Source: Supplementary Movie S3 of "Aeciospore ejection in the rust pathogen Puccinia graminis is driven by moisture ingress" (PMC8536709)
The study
The authors use electron microscopy, high-speed videography and mathematical modelling to study how aeciospores leave the cluster cups (aecia) that the fungus forms on the underside of leaves of its shrub host, Berberis vulgaris, and how far they may spread.

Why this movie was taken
It is one of the high-speed recordings used to measure how aeciospores are released. Naturally infected leaves were collected in the UK and kept at 4 °C; a leaf fragment was held over water and the cups were sprayed with water mist. Single greyscale view, LED lighting, no stain or fluorescent marker. Photron camera with 12× zoom lens, 3000 frames per second (about 0.33 ms per frame); the printed clock runs from 0 to 79 ms. Some frames may be repeats. No scale bar; elsewhere the paper gives cups protruding about 95–680 µm and spores about 14 µm wide inside the cups. No structure is labelled in the frames.

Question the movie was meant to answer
Do spores leave the cups during the recording, and if so from where, in what grouping, in what direction and how does their speed change?

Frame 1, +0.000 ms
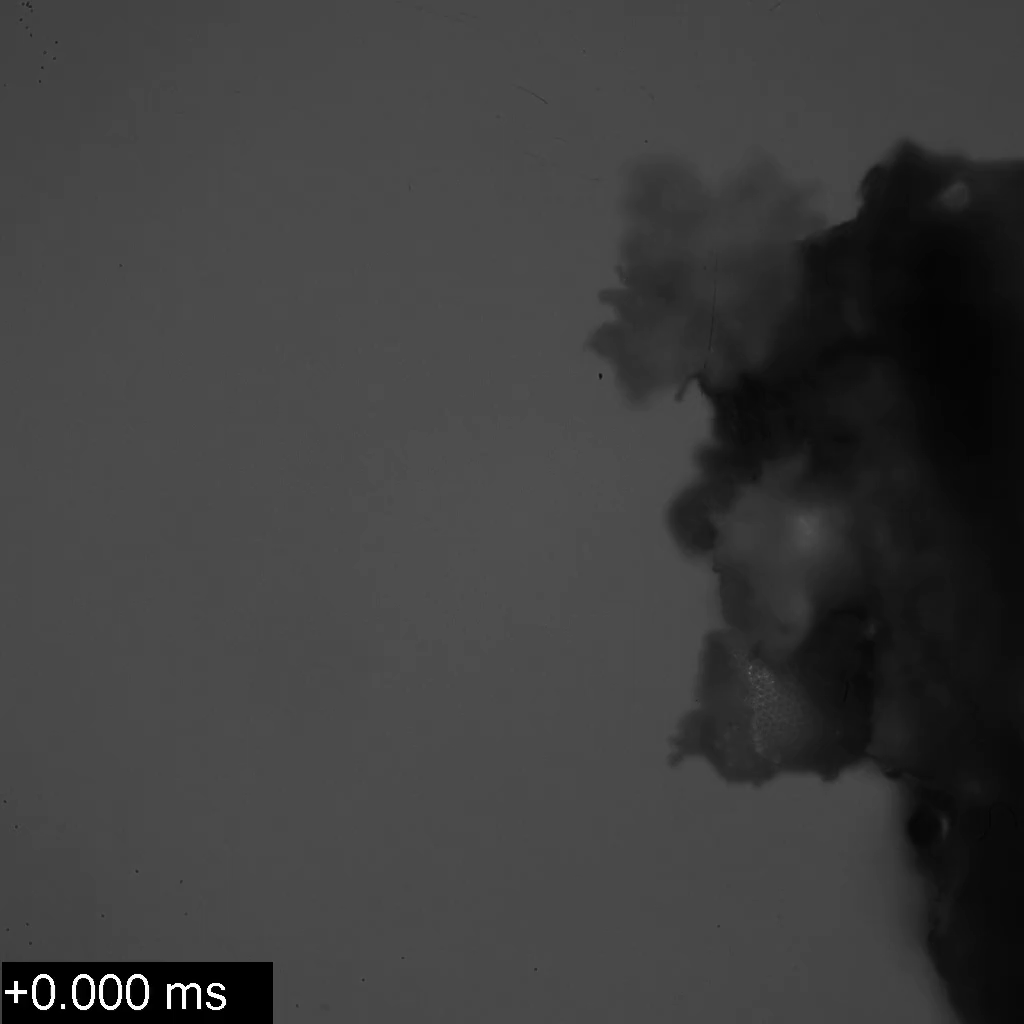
The barberry leaf fragment is held edge-on, a dark silhouette, and the rust has pushed several aecia out from its surface into the open air. Each aecium is a fungal cup with a one-cell-thick wall, the peridium. The ragged, lobed free edges of these cups fit a peridium that has already split open, so mature spores should have a way out. On the lowest cup, a fine mosaic of small bright facets is probably the peridial cells, although packed spores under a thin wall could look similar.

In rust aecia generally, cells at the cup base bud off chains of aeciospores, which press each other into polyhedral shapes. When they take up water, turgor is thought to make flattened faces round off suddenly, so that neighbours push apart and spores are flung out, singly or in clumps. The water mist tests this trigger, and 3000 frames per second should resolve launch and slowing by air drag.

At time zero the cups appear loaded but quiet, with no spray of spores in front of them. One small dark speck lies just off the rim of the uppermost cup. It could be a spore already free or merely debris, and only movement can decide.

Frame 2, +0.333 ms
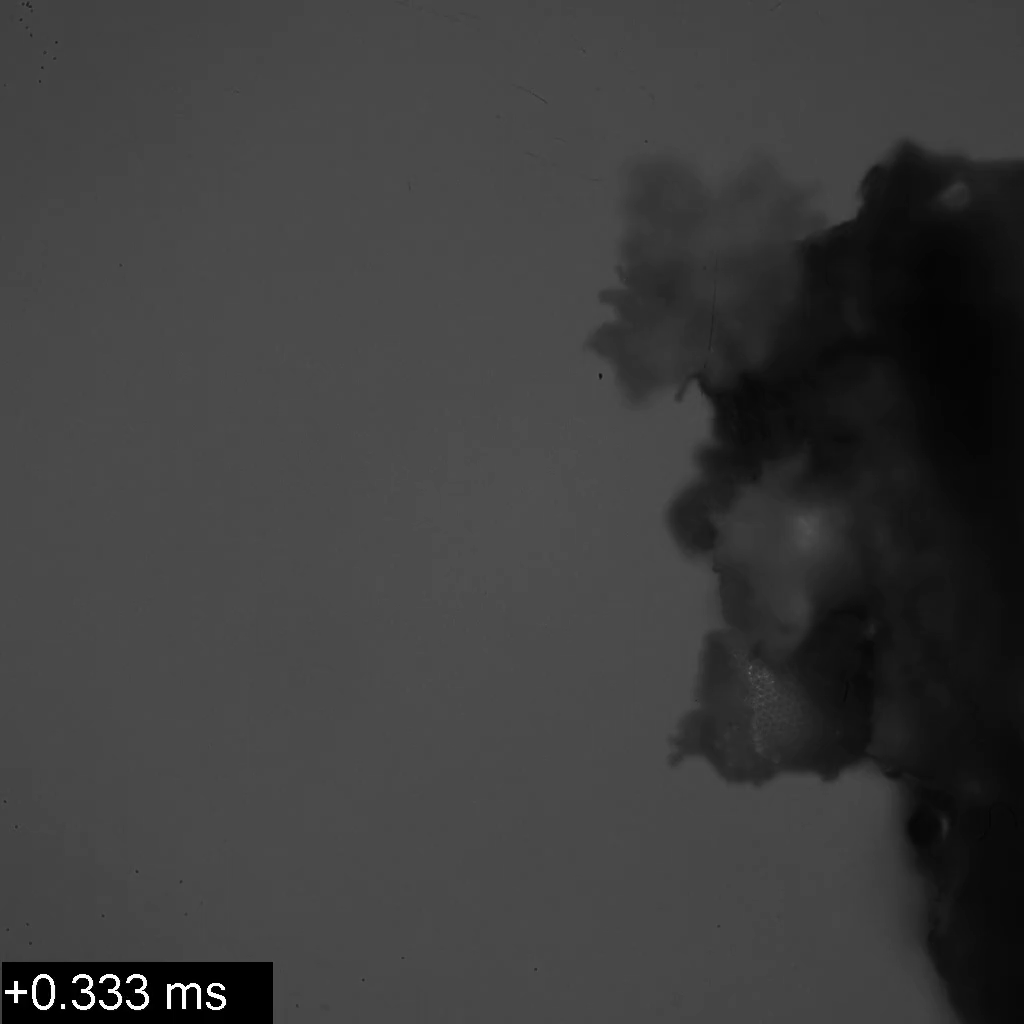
The aecia stay quiet over this third of a millisecond. The torn peridial lobes, the bulging dark mass beside the middle cup and the faceted patch on the lowest cup all hold their places, and no spore or clump can be made out leaving a rim. Any water uptake or build-up of pressure among the packed aeciospores is therefore still hidden inside the cups. One quiet frame neither supports nor weakens the turgor-driven rounding idea.

The speck off the uppermost cup has not moved measurably, so it is not a spore in fast ballistic flight, which should shift visibly between frames at this rate. A spore already slowed by drag and merely settling could look still over so short a time, but a particle stuck in place or dirt in the optical path is also possible.

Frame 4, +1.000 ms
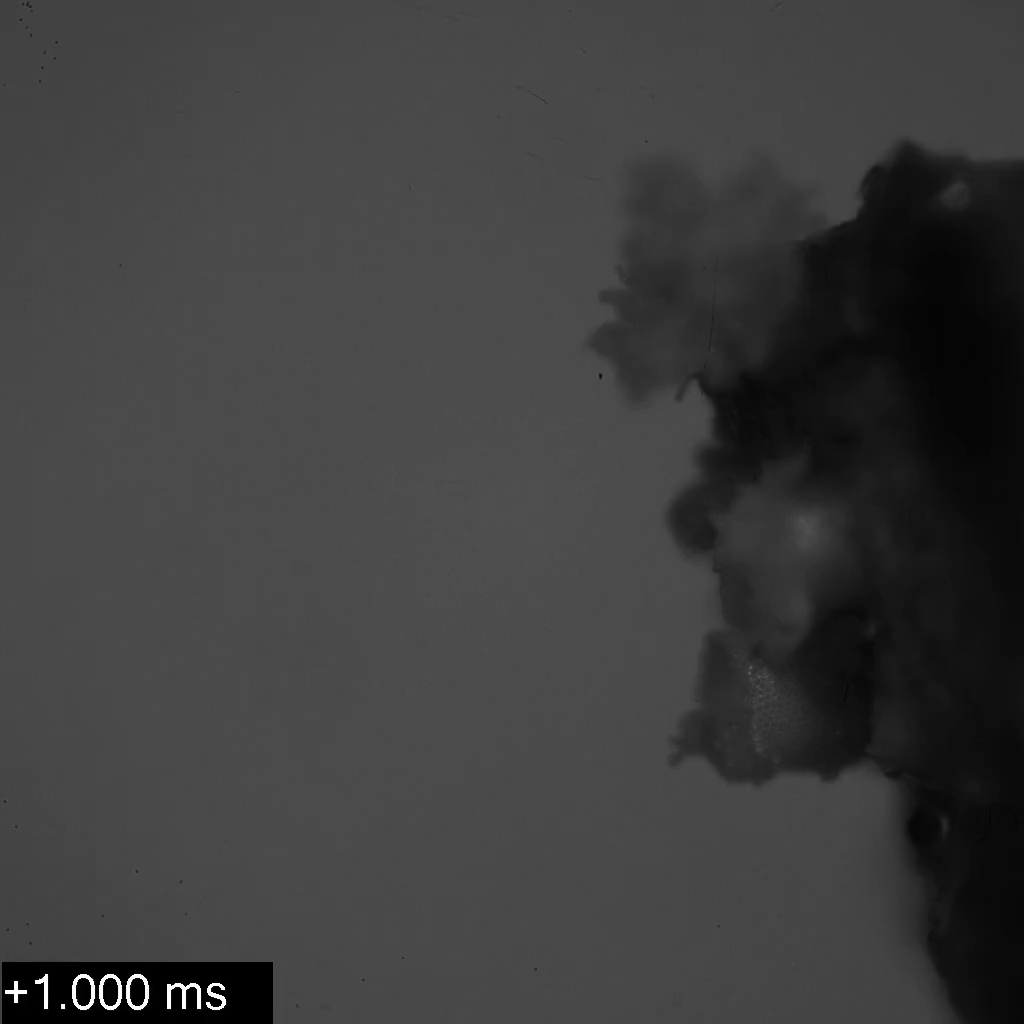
The aecia stay quiet through the first millisecond: no aeciospore or clump appears in the air in front of any cup, and the torn peridial lobes and the faceted patch on the lowest cup keep their shape and place. This says little against turgor-driven launch. Water has to enter the spores before their flattened faces can snap round, and that uptake probably takes far longer than a millisecond, while the snap itself should be very brief. Spores could be loading pressure now with no outward sign, or these cups may not yet be wet enough.

The speck beside the uppermost cup still has not moved. A free spore about 14 µm wide, with roughly the density of water, should sink at about 6 mm per second, or only about 6 µm in a millisecond, which would barely show if the cups are of typical size. Its stillness therefore leans only slightly towards a stuck particle or dirt in the optical path, and a longer wait is needed to rule out slow settling.

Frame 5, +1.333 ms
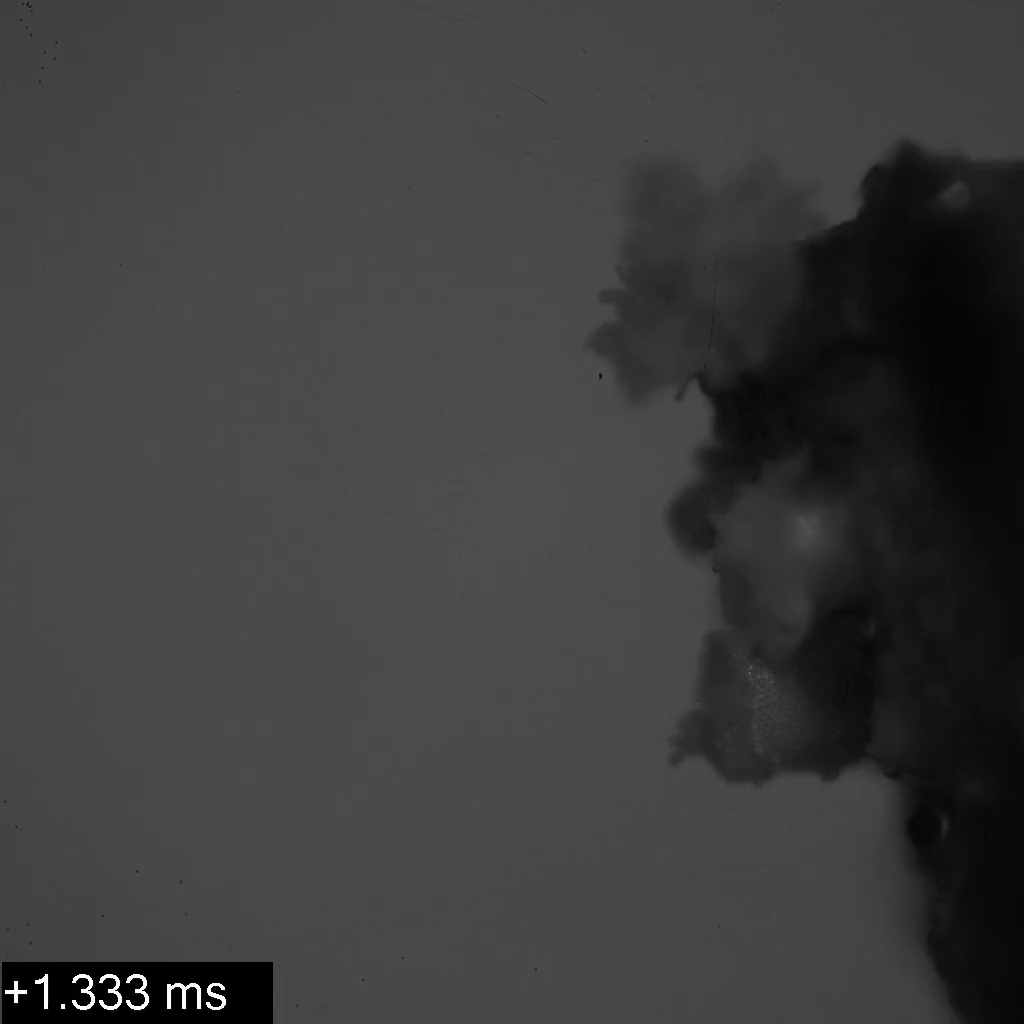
The aecia show no visible release over this further third of a millisecond. No aeciospore or clump can be made out in the air in front of any cup, and the torn peridial lobes, the dark mass beside the middle cup and the faceted patch on the lowest cup all stay where they were. The facets also keep their spacing, so whichever cells make up that patch, peridium or packed spores, are not visibly swelling or shifting. Spores deeper in the cups, hidden by the wall, could still be taking up water and pressing harder on one another, but nothing here shows it.

The empty air is weak evidence against a launch at this moment. A body this small leaving at about 1 m/s would be smeared over hundreds of micrometres in one exposure and could be too faint to see. The speck off the uppermost cup is still in place, which adds only slightly to the case for a stuck particle or dirt.

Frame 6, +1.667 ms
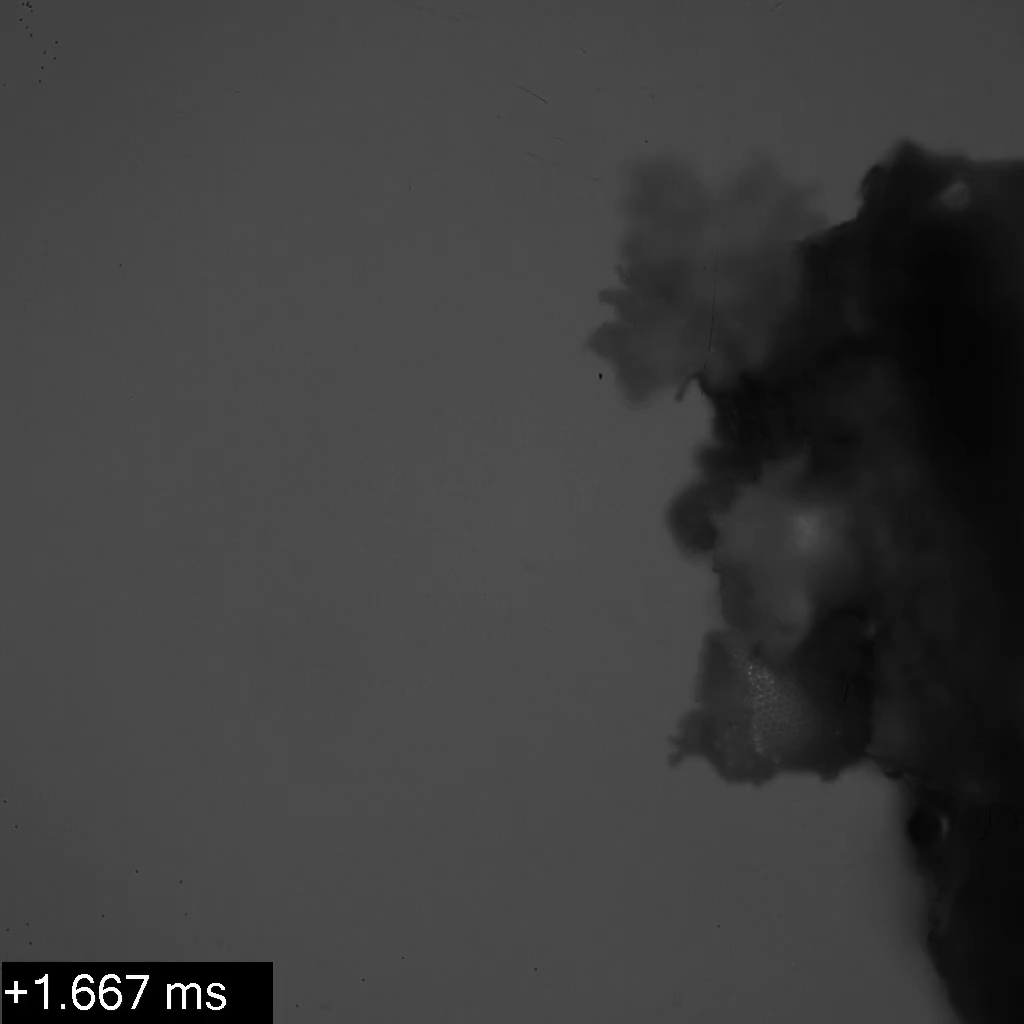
The rust has just fired something from its lowest cup. At 1.667 ms two faint, aligned smears lie in the air just off that cup's outer edge, probably parts of one streak left by a single body crossing during the exposure. They slope outward and upward at very roughly 30° and were absent a third of a millisecond earlier. An aeciospore, or a few stuck together, is the likeliest body, though a mist droplet could smear the same way.

A launch this abrupt is what stored pressure released suddenly would give, as proposed for packed spores snapping round. The snap itself cannot be seen. The peridial lobes, the dark mass beside the middle cup and the faceted patch keep their shape, so the cup wall neither recoils nor collapses as the body leaves, and differences in facet brightness are only flicker.

The speck off the uppermost cup remains fixed, as do similar specks scattered far from the leaf, which makes dirt in the optical path more likely than a freed spore.

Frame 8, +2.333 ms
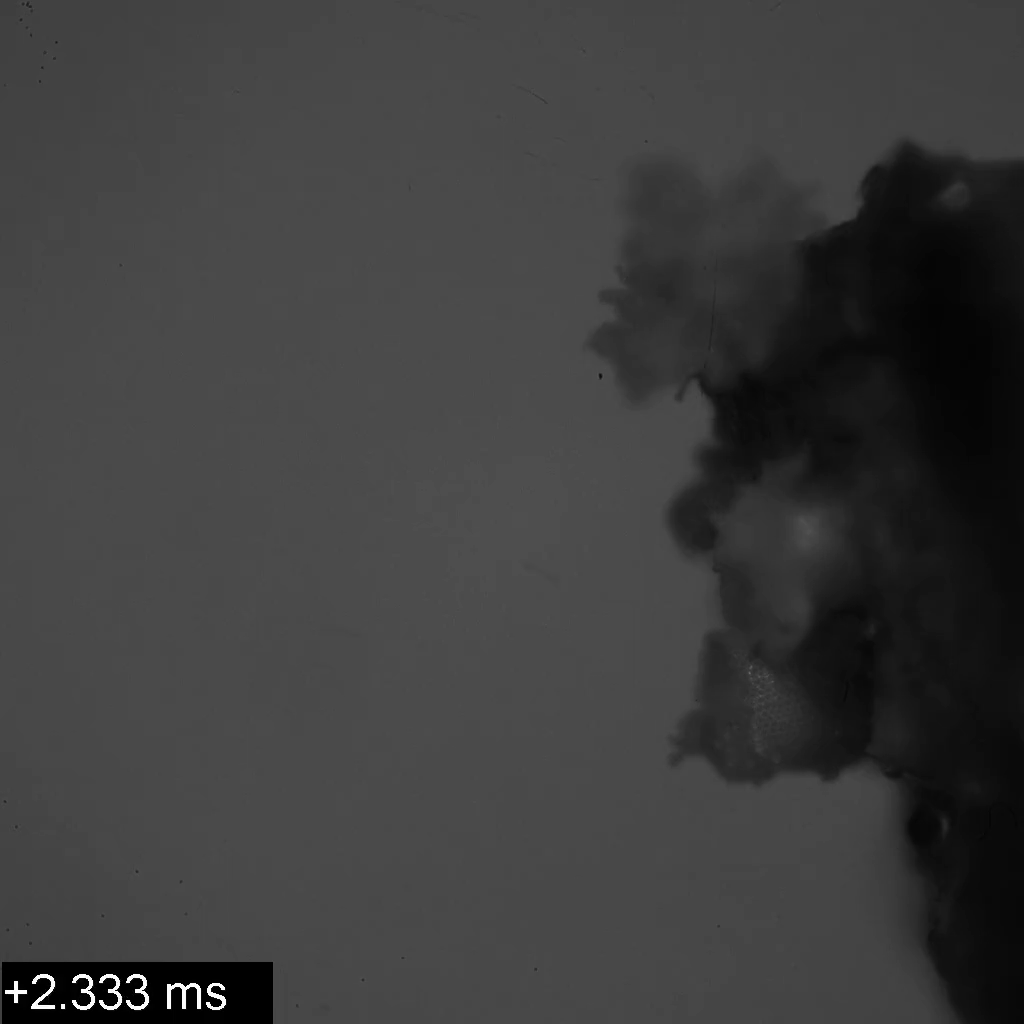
Two bodies, probably aeciospores or small groups of them, are now flying away from the aecia. The nearer is a short streak in front of the lower cups, still moving outward and upward. Since 1.667 ms it has covered roughly two-thirds of the lowest cup's width. If that cup is a few hundred micrometres across, this is several tenths of a metre per second, far faster than settling or a gentle draught could carry a spore. The farther is a fainter, nearly level streak well beyond the first, so it either left faster or left earlier.

The peridial lobes, the dark mass beside the middle cup and the faceted mosaic on the lowest cup keep their outlines and spacing. The aecium therefore sheds these bodies without visible movement of its wall, which fits a small local release better than squeezing of the whole cup.

The speck off the uppermost cup can now be judged better. In still air, a 14 µm aeciospore should have sunk by about its own width since time zero. The speck has not moved measurably, so it is probably a stuck particle or dirt in the optical path.

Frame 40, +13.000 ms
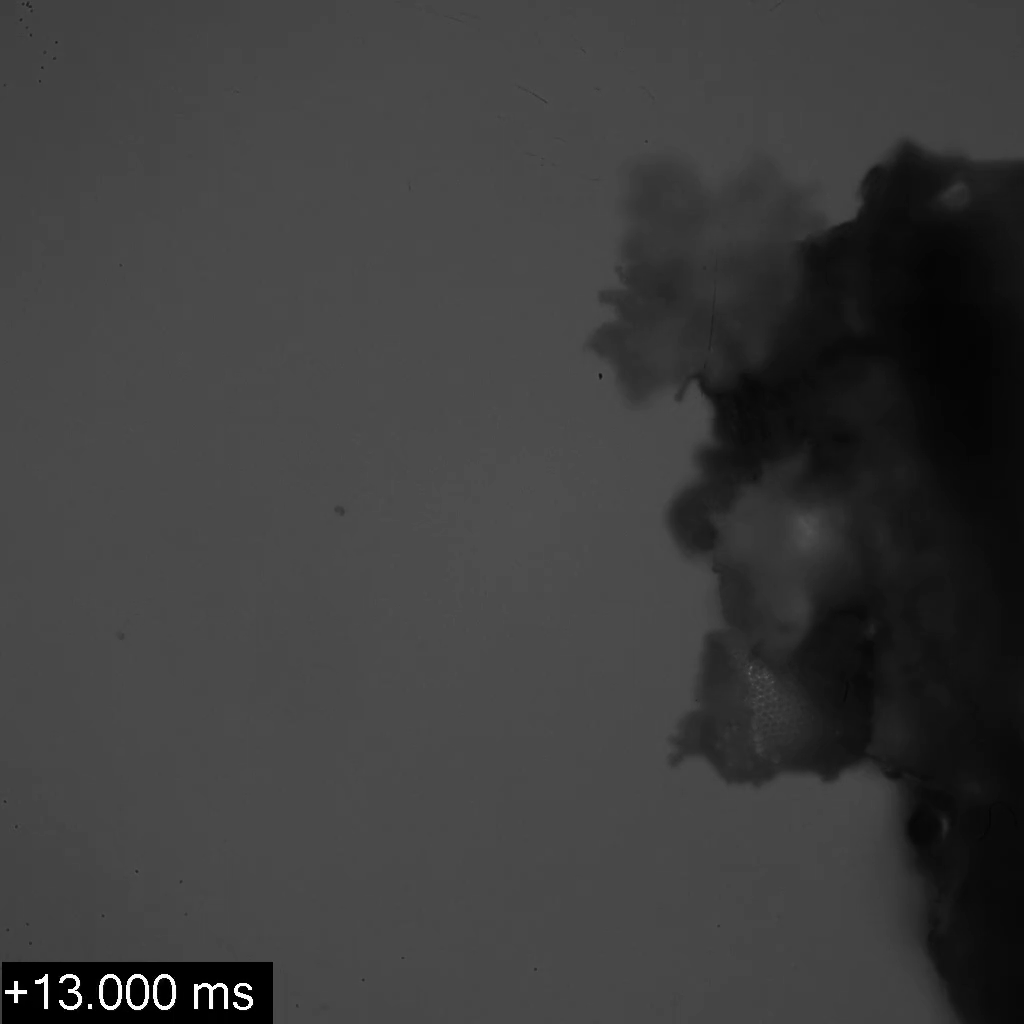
Air drag has stopped the two bodies, probably aeciospores, and gravity has taken over. The nearer one keeps only about a third of its 2.333 ms outward speed by 4 ms and almost none by 8 ms. It rises until about 6 ms, then sinks at a nearly steady rate. The farther one brakes even faster, flies almost level, and starts sinking at about 4.5 ms. Their speeds fall by a factor of e in about 1.6 and 1.2 ms, and a body that brakes faster also settles more slowly. Those times correspond to water-density spheres roughly 23 and 20 µm across, sinking at about 16 and 12 mm/s in still air. This is spore size, though mist droplets cannot be excluded.

Traced back, both flights meet the outer edge of the lowest cup within about 0.3 ms of each other, so they probably belong to one burst. On the scale set by their fall, they now lie about 1.2 and 2 mm beyond it. The nearer body looks elongated and bent, perhaps a spore pair. The peridial lobes look unchanged, and the fixed speck is not a falling spore.

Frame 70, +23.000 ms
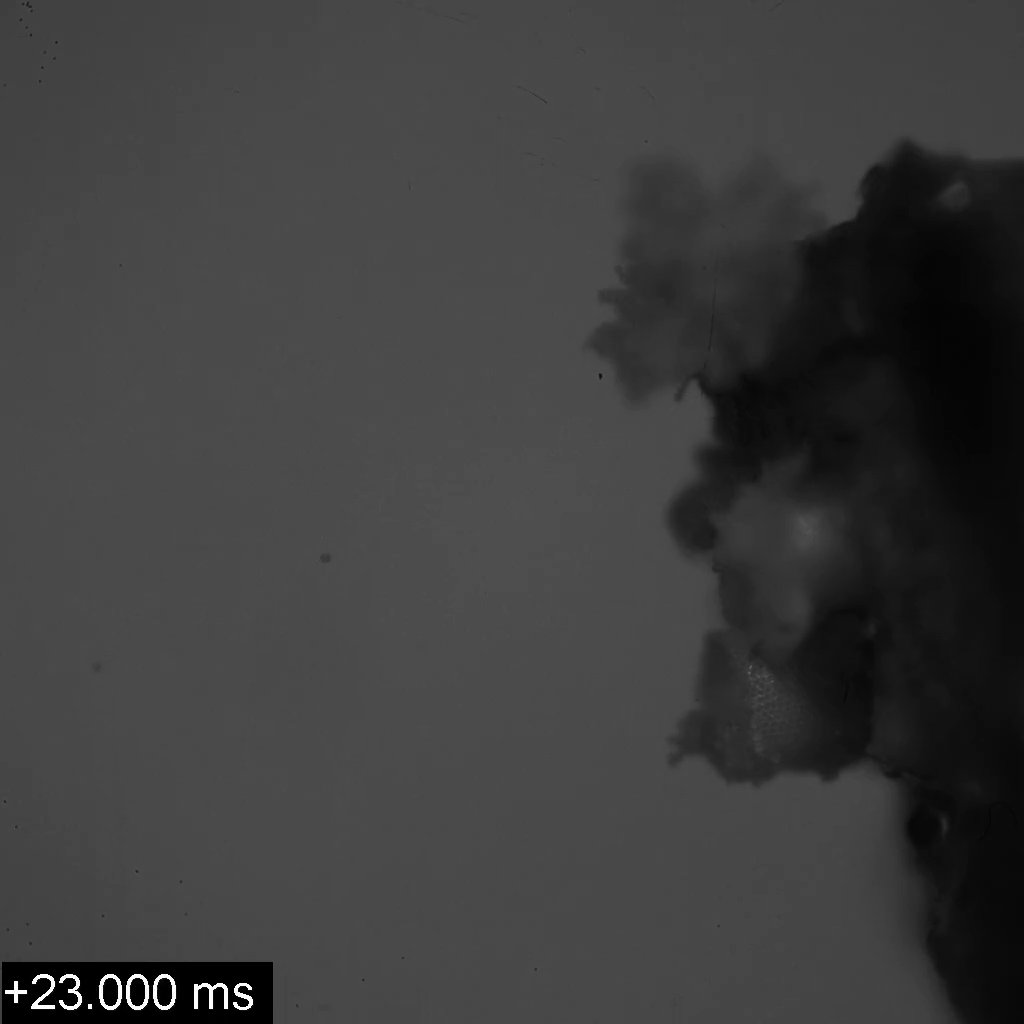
The two airborne particles are now carried by air and gravity, with nothing left of their launch. Over these 10 ms the nearer one sinks at an almost constant rate, the mark of terminal fall, while creeping outward at a similarly steady pace. A spore-sized body loses its launch speed within a few milliseconds, so this persistent sideways drift probably comes from a weak air current. The farther particle drifts outward almost twice as fast, so the air may not be moving uniformly.

The nearer particle falls about 1.5 times faster, close to what two joined spores would do beside a single spore. It also looks faintly two-lobed at times, perhaps a tumbling pair, but a larger spore, a mist droplet or uneven air remains possible.

The aecia show no further release, and their peridial lobes hold still. Discharge therefore looks sporadic here, with no sustained jet; wind would have to carry these spores much farther.

